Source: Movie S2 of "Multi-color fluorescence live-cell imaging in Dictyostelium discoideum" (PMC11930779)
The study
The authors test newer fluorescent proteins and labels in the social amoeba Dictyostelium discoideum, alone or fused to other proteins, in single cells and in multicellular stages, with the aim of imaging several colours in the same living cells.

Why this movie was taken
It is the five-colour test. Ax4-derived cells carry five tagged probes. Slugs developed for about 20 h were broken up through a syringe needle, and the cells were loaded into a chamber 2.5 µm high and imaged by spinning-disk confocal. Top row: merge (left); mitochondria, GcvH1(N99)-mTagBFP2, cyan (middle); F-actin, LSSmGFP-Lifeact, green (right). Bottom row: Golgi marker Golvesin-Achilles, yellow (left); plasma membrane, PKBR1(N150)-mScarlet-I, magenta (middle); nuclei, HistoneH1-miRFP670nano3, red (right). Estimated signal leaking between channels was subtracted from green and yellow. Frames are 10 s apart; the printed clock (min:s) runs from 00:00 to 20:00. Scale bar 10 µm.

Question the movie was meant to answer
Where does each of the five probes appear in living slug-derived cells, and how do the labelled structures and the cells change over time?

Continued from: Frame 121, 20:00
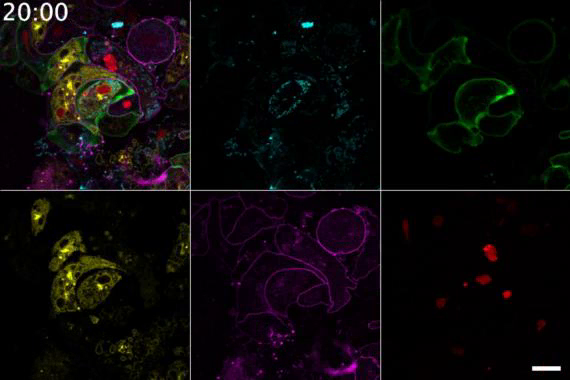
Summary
Cells from a disrupted slug stay motile, crawling through a confined layer by extending actin-filled fronts and withdrawing rears. At 00:00 they are packed and mostly elongated; by 01:00 some retract Lifeact-thick rears while neighbours take the space. Lifeact thickens at both ends, so only movement identifies polarity, and several cells reverse it. Nuclei and mitochondria generally follow the cell body; the Golgi lies ahead of or behind the nucleus.

The dim Golvesin cell shows this best. It retracts one end (01:00), moves back toward it (04:40), chooses between two fronts (05:40–07:00), steers its Lifeact cap through a U-turn (by 09:10), compacts (12:10) and cups a Lifeact-poor neighbour (15:40). It opens a second, perhaps bleb-derived front at 16:20, then abandons it by 20:00. The bright Golvesin cell extends an arm (12:10), hauls its nucleus and Golgi about 14 µm through a neck into it (15:40), trails its old body as a tail and finally arches over its neighbours. From about 18:10 the central cells turn together. The large rounded cell hardly moves, and stationary GcvH1 clusters are probably debris.

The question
The movie answers location clearly and change over time partly. PKBR1(N150) outlines the plasma membrane, and histone H1 marks nuclei. GcvH1 labels rods and dots that rearrange around the nucleus (12:10, 15:40, 20:00). Lifeact marks cortex, fronts and retracting rears, condensing into a dense block at 15:40 and a wedge at 20:00. Golvesin marks compact, often juxtanuclear clusters, but also labels the cell body and vacuole rims of strong expressers, so it is not purely Golgi there. All five remain detectable for 20 minutes while cells reshape, although the PKBR1 signal falls by roughly half. Uneven expression means few cells show all five well. One confocal plane, no second organelle marker and no intact-slug comparison limit conclusions about remodelling, cell type and cause.

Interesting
1. The dim Golvesin cell steers a persistent actin front (09:10, 14:50, 18:10–20:00), often against the Lifeact-poor neighbour. This could reflect contact guidance, a local signal or mechanical deflection. Steering is fairly certain in this one cell; the cause is not. In other Dictyostelium work, tail-following on contact is reduced without TgrB1 (PMC7213982). The study's PIP3, Ras and Rac reporters, imaged for longer in cells lacking TgrB1/TgrC1 or cAMP receptors, would help separate these.

2. Mitochondria stay out of dense Lifeact zones, where GcvH1 signal is several-fold lower than in the cell body, and crowd into a corner when the cap leaves it (14:50). Actin may act as a sieve, or microtubules may fail to enter. Exclusion is well supported because the mitochondrial channel was not leak-corrected, though Lifeact's own weakness over mitochondria could be exaggerated by that correction. The mechanism is a guess. Brief latrunculin treatment, with a microtubule marker, would test it.

3. Nuclei become rods and recover: the bright Golvesin cell's nucleus reaches about 9 µm (04:40), shortens by 05:40, and thins again to pass a neck (15:40). A compliant nucleus may let cells pass narrow gaps. Shape change is clear, though tilt could contribute. Three-dimensional imaging in channels of known width, with and without the lamin NE81, would test this.

